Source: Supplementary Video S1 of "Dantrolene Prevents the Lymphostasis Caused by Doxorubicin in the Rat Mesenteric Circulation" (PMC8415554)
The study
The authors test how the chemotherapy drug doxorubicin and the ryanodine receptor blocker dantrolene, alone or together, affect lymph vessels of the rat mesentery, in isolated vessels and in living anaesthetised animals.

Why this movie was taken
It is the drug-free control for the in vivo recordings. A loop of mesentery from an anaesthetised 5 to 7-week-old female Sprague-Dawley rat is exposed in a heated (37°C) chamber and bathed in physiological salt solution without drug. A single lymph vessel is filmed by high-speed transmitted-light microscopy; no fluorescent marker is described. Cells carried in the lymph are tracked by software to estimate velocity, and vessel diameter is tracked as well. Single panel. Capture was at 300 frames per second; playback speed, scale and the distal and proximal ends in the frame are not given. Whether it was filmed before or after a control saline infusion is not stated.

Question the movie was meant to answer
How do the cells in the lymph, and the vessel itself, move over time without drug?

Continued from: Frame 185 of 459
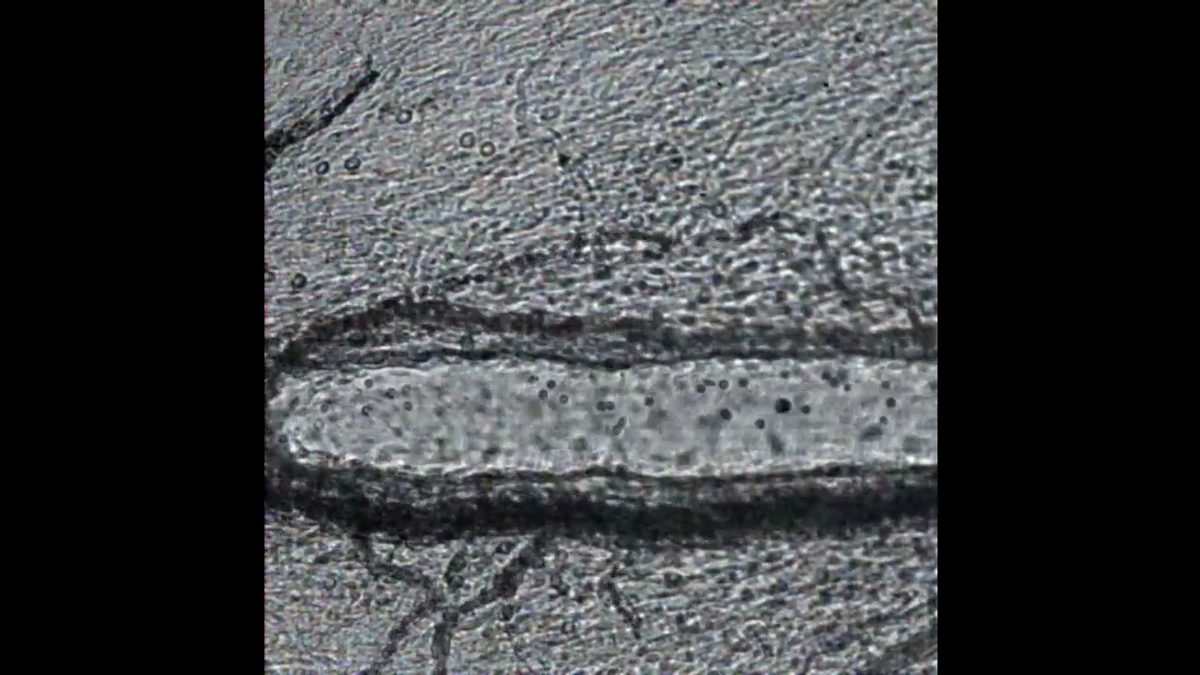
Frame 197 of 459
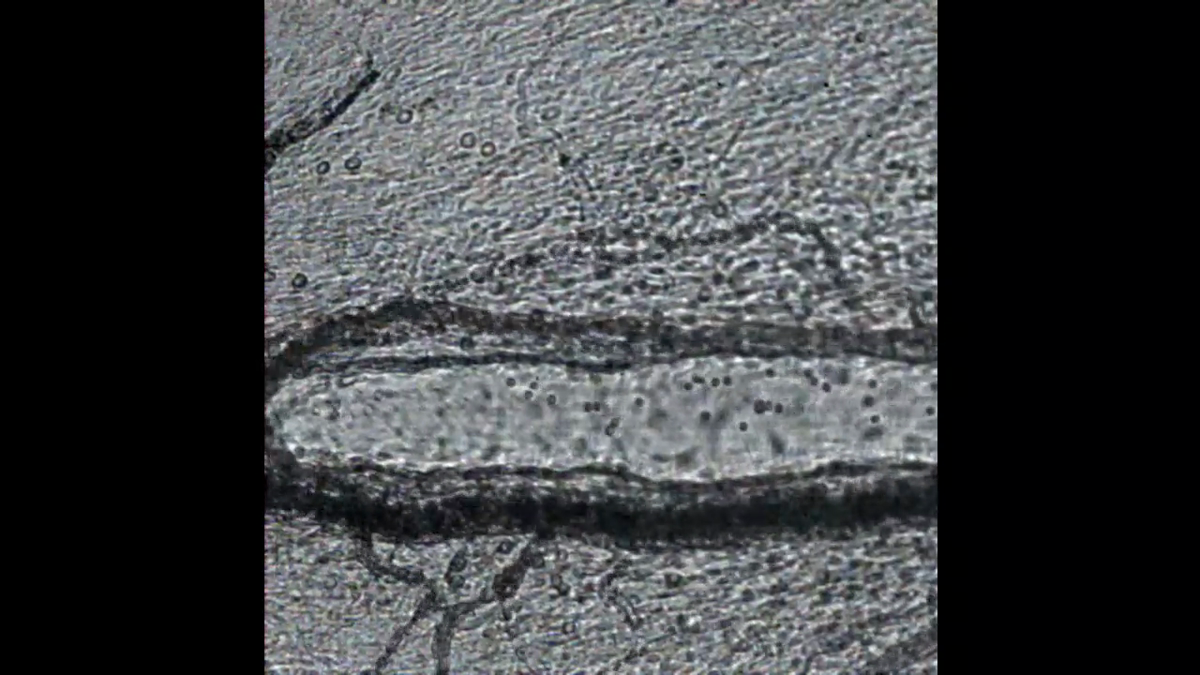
The contraction reaches its deepest point and lymph flow reverses. The lumen near the rounded end is now 30-40% narrower than at rest. Further along it narrowed less, and the middle of the view is already re-widening while the part near the rounded end is still tight, so relaxation starts in mid-segment.

The large dark cell and a mid-lumen pair advance about another half of the lumen's width, almost stop together, then reverse. They return briskly, slow, and quicken slightly at the end. Cells just inside the rounded end retreat much less than those further along. The returning lymph therefore seems mostly to refill this segment rather than leave through the rounded end, which would fit a valve there closing against backflow, although no leaflet movement can be made out. The reversal starts slightly before the wall visibly relaxes, so raised pressure toward the open end, perhaps from a contracting downstream lymphangion, probably contributes.

Shear persists on the return: cells beneath the upper wall cover about half the pair's distance. The pale "elongated cell" again lags; it now resolves at times into two touching bodies, so it is probably a tumbling cell doublet, correcting my last note.

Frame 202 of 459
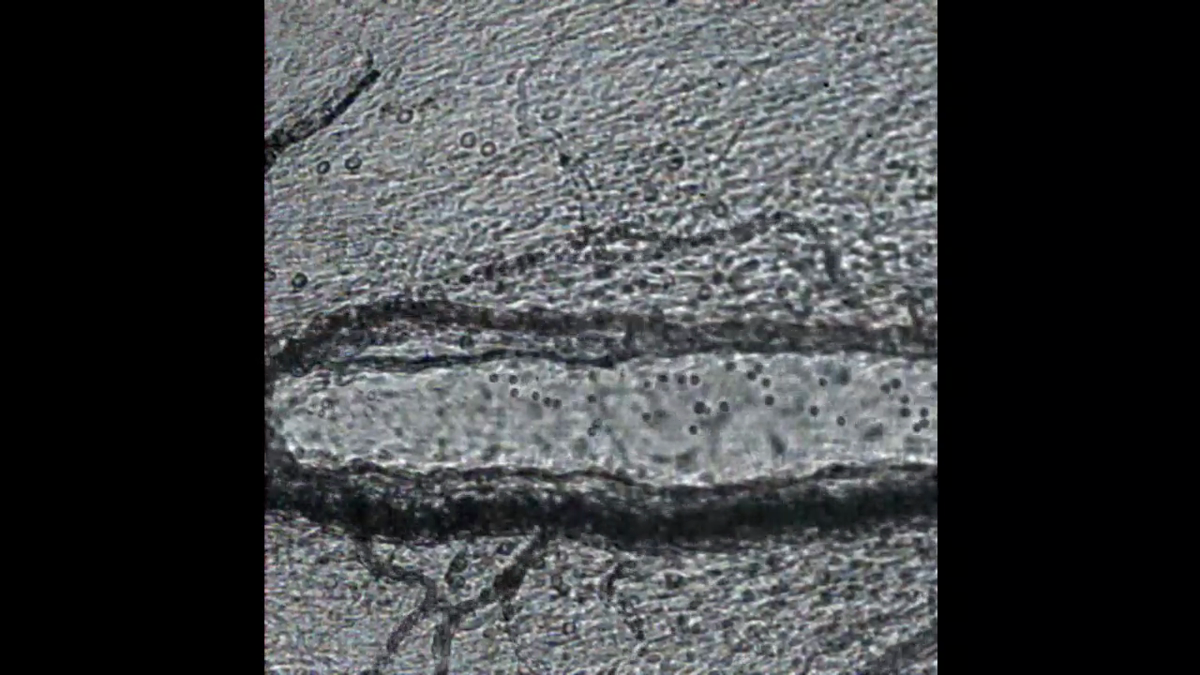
The segment is relaxing and refilling, taking up lymph that runs back from the open end. The large dark cell returns toward the rounded end by about half the lumen's width at a fairly even pace, easing only in the last step, while more cells enter from the open end. Mid-segment recovers fastest, with the lumen widening by roughly a tenth of its resting width, whereas the part near the rounded end stays almost fully contracted.

The mid-lumen pair nearer the rounded end moves only about two-thirds as far as the large cell, and cells close to that end hardly move. Flow that fades along the vessel in this way is what a widening wall would produce if little lymph passes through the rounded end. Differences in depth could add to the contrast.

The inward step of the upper wall marks the border between relaxed and still contracted wall, and it shifts toward the rounded end. Cells beneath the upper wall cover only a little over half the large cell's distance, and the tumbling doublet under a third, so shear persists. The large cell also draws away from its companion, probably because they ride at different depths.

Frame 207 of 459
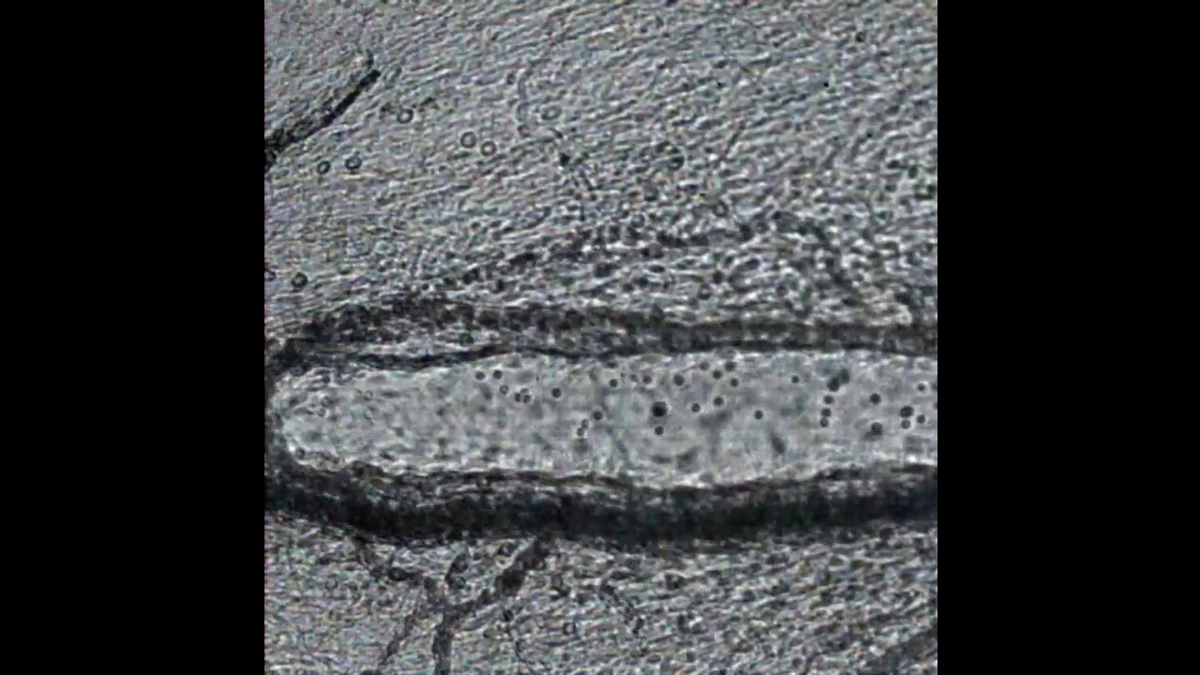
Relaxation spreads along the segment and lymph still runs back toward the rounded end, more slowly. The large dark cell covers about a third of the lumen's width at a steady pace, down from about half last time. Mid-segment has almost regained its resting width, while near the rounded end the lumen is still 25-35% narrower and only beginning to open. The inward step of the upper wall moves further toward the rounded end, and nearby cells, including the mid-lumen pair, drift toward that wall as they travel, so lymph is following the wall outward.

Whether the muscle lets go progressively, or returning lymph opens wall that has already relaxed, cannot be told from the wall alone; both may act together. Cells nearest the rounded end remain almost still, so the backflow is being stored in the widening segment.

Shear persists: cells beneath the upper wall move a little over a third as far as the large cell, and the doublet less than a third. A cell between the large cell and the pair outpaces both, so depth also contributes to differences in speed.

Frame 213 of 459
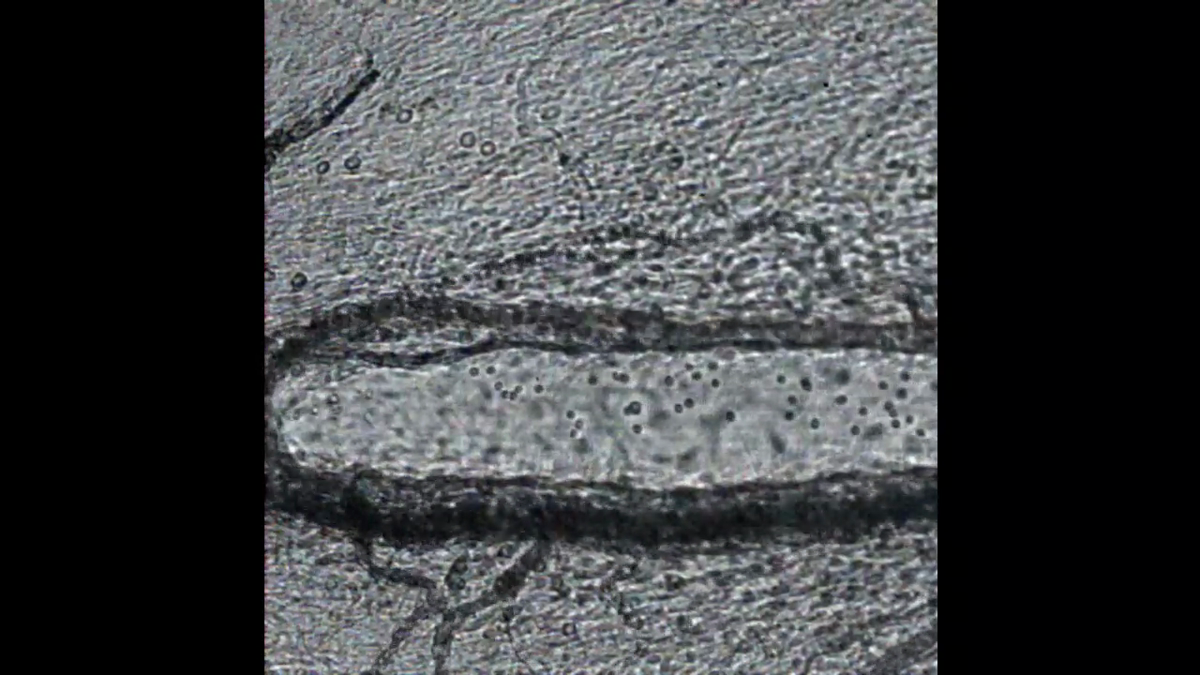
The return flow toward the rounded end is running down, so the pressure difference behind it has probably almost equalised. The large dark cell covers only about a fifth of the lumen's width, with steps shrinking almost to nothing by the end. Cells further toward the open end slow too, and the flow has not visibly turned.

The wall goes on relaxing. Between the rounded end and mid-segment the lumen gains several per cent of its width, and nearby cells edge outward with the upper wall before nearly stopping. Close to the rounded end the lumen is still 20-30% narrower than at rest, so relaxation is incomplete there when the backflow ends.

A single cell catches and overtakes the tumbling doublet, moving about three times as far along almost the same line. This strongly supports my view that the doublet rides at a different, slower depth, probably nearer the front or back wall. The large cell now shows a smaller body at its edge, so it may itself be a cell cluster turning, or two cells overlapping in depth.

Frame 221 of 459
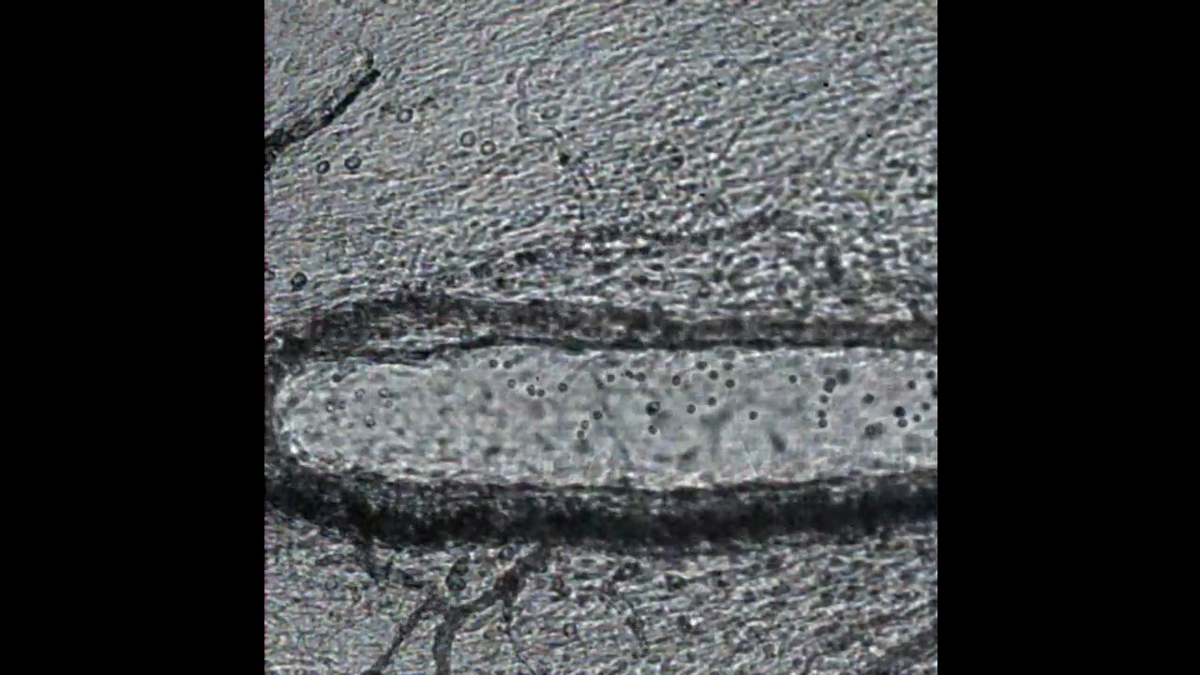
The lymph turns again and begins a new outward stroke while the wall is still relaxing. The large dark cell creeps a last little way toward the rounded end and almost stops. It then moves away with lengthening steps, covering nearly a fifth of the lumen's width from its turning point. Cells along the segment turn with it, as expected for carriage by one pressure-driven flow.

Cells just inside the rounded end, which had hardly moved during the backflow, now set off too, and pale, outlined cells gather there as speed builds. Lymph is therefore entering through that end again, which fits a valve reopening once upstream pressure exceeds the pressure in this relaxing segment. Depth also separates neighbours: one cell travels over three times as far as two others close beside it.

The lumen widens by about another 4% of its resting width near the rounded end, and a pair beneath the upper wall drifts toward it while moving along. A stroke that begins while this segment is widening is not its own ejection. It is more likely inflow from upstream, perhaps aided by the low pressure of the relaxing wall.

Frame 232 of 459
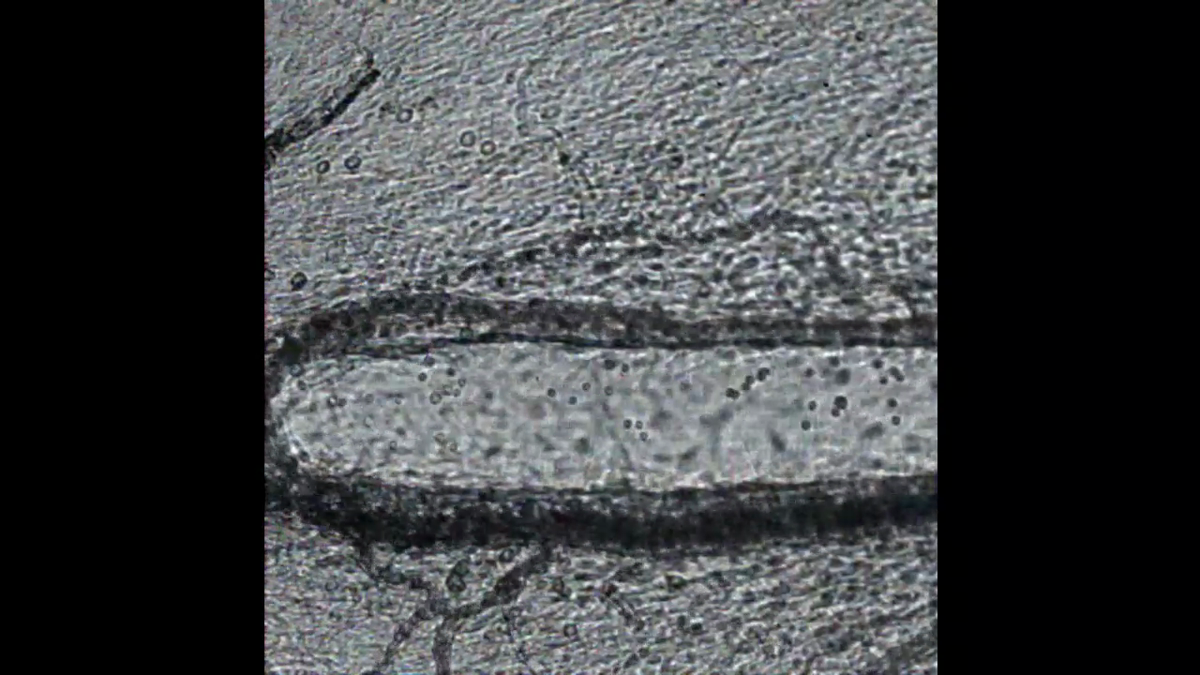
The outward stroke has grown into a steadily accelerating flow, so the pressure difference driving lymph away from the rounded end is still building. The large dark cell covers about 1.4 times the lumen's width, and its pace roughly doubles from start to finish. Fresh cells follow from the rounded end, including pale, outlined ones, so this lymph again appears to be supplied through it.

Shear is strong: the pair beneath the upper wall covers about 60% of the large cell's distance, while the large cell pulls ahead of the companion once beside it. A single cell catches the doublet, travelling about four times as far along a neighbouring line. The doublet's two bodies swap lead and separate slightly, so they may be unattached neighbours at different depths rather than a joined, tumbling pair.

Near the rounded end the inward step of the upper wall flattens and the lumen widens by 3-8% of its resting width, though it is still about a fifth narrower than before the contraction. The rest of the segment is nearly back to rest. Filling and through-flow therefore go on together, and this stroke is not an ejection by the visible wall.

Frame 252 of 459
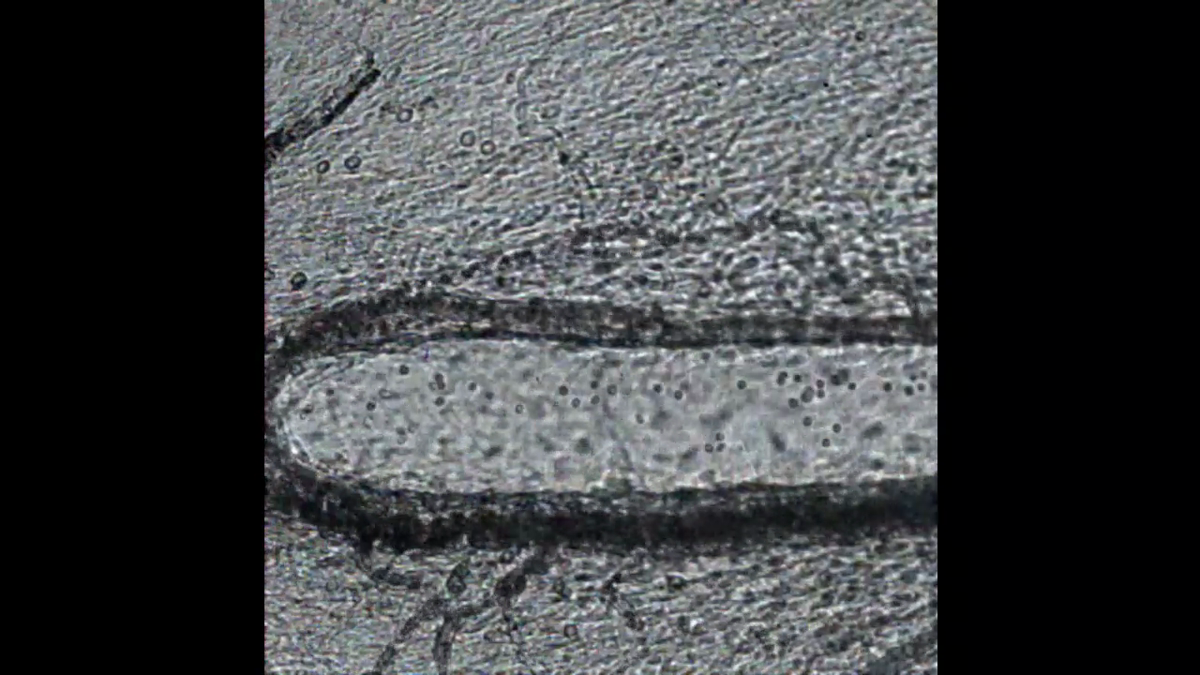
The outward stroke quickens further, levels off and has just begun to ease, carrying much lymph away from the rounded end. The large dark cell leaves this segment early, and fresh lymph takes over. A loose cluster in the upper half of the lumen, whose members partly rearrange, travels at about a fifth to a quarter of the lumen's width per frame, far below the peak of the first surge. A pair in the lower half keeps its shape and advances about half as fast at a nearly even rate. The speed difference fits shear across the lumen, depth included.

Sharp cells thin out just inside the rounded end, then fill in again, so lymph still arrives in unevenly loaded parcels, with most focused cells along upper streamlines.

The wall is still recovering. Near the rounded end the lumen gains another 5-8% of its resting width and remains about a tenth narrower than before the contraction, while the rest is almost fully open. This segment is therefore both a conduit for lymph from upstream and still refilling its own volume.

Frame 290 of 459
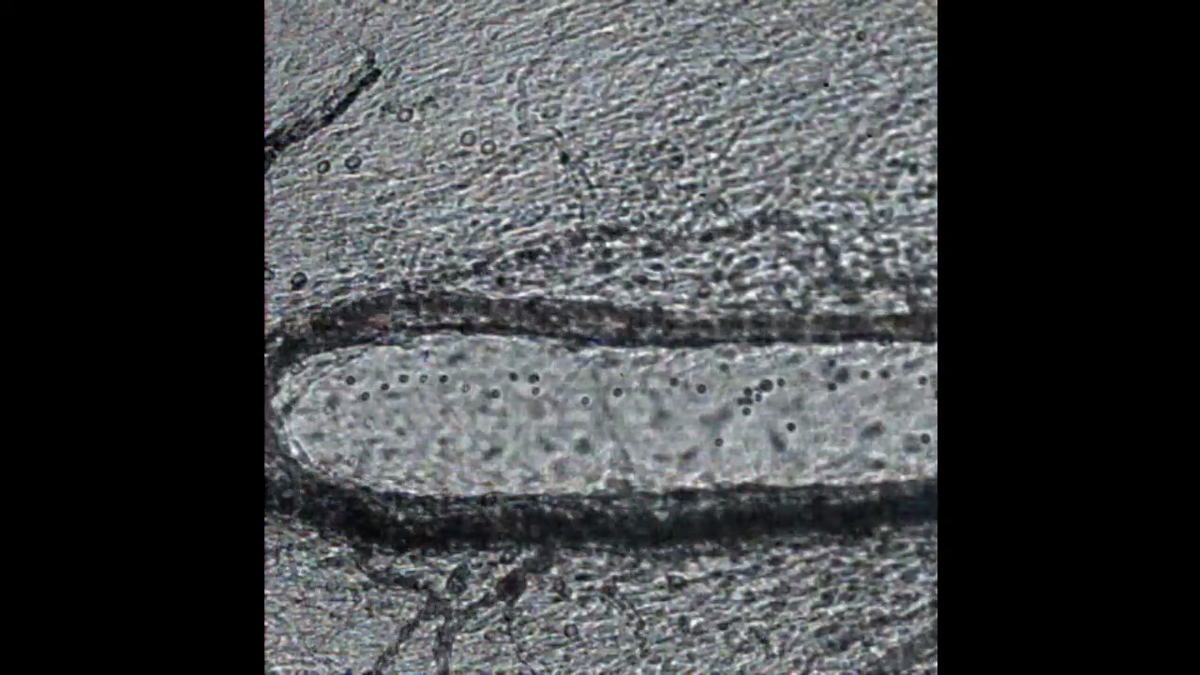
The outward flow dips, picks up again briefly and then runs down almost to a standstill, so the pressure difference carrying lymph away from the rounded end is fading. Before it fades it carries lymph by several more lumen widths. A loose cluster beyond mid-segment then advances only about a fifth of the lumen's width, followed by about a tenth over a similar time. A large pair nearer the rounded end slows in parallel. No return stroke has begun, so most of what this outward stroke carried has not yet been given back.

Cells entering through the rounded end line up as a file in the upper part of the lumen, and some neighbours spread apart, as expected in lymph shearing across depth. Two cells below mid-lumen advance less than the cluster, again fitting slower streamlines.

Near the rounded end the lumen widens by a further 5-10% and is now within a few per cent of its width before the contraction. Recovery there takes several times longer than the contraction itself did. The flow comes to rest as this refilling finishes, so the two may be linked, although fading upstream pressure would also slow it.

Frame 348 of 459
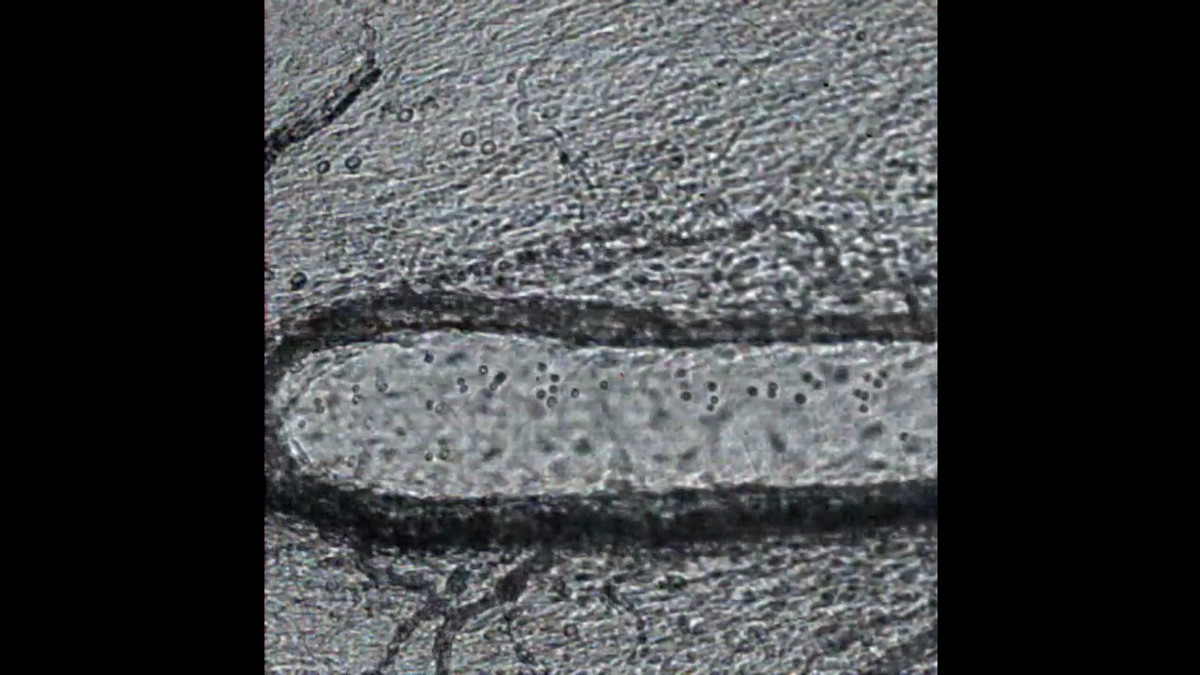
The outward flow pauses, makes one more strong push, then slips partly back, so this drug-free segment is again coupled to a pressure gradient that reverses. At first cells barely move. They are then swept away from the rounded end by about three lumen widths, at up to a third of a width per frame, before nearly halting. My last note therefore caught a pause rather than the end of the outward flow. Cells beneath the upper wall next fall back toward the rounded end by about a third of the lumen's width and recover slightly by the close.

A pale pair near the lower wall makes the same return but covers somewhat less distance, so shear persists on that side too. Fresh cells fill the segment, and net transport is clearly outward.

The push comes without any narrowing. Near the rounded end the lumen instead gains a last 3% or so and regains its full resting width, while the rest holds steady. The push is therefore not an ejection by this wall; inflow from an upstream lymphangion or pressure from outside is more likely.

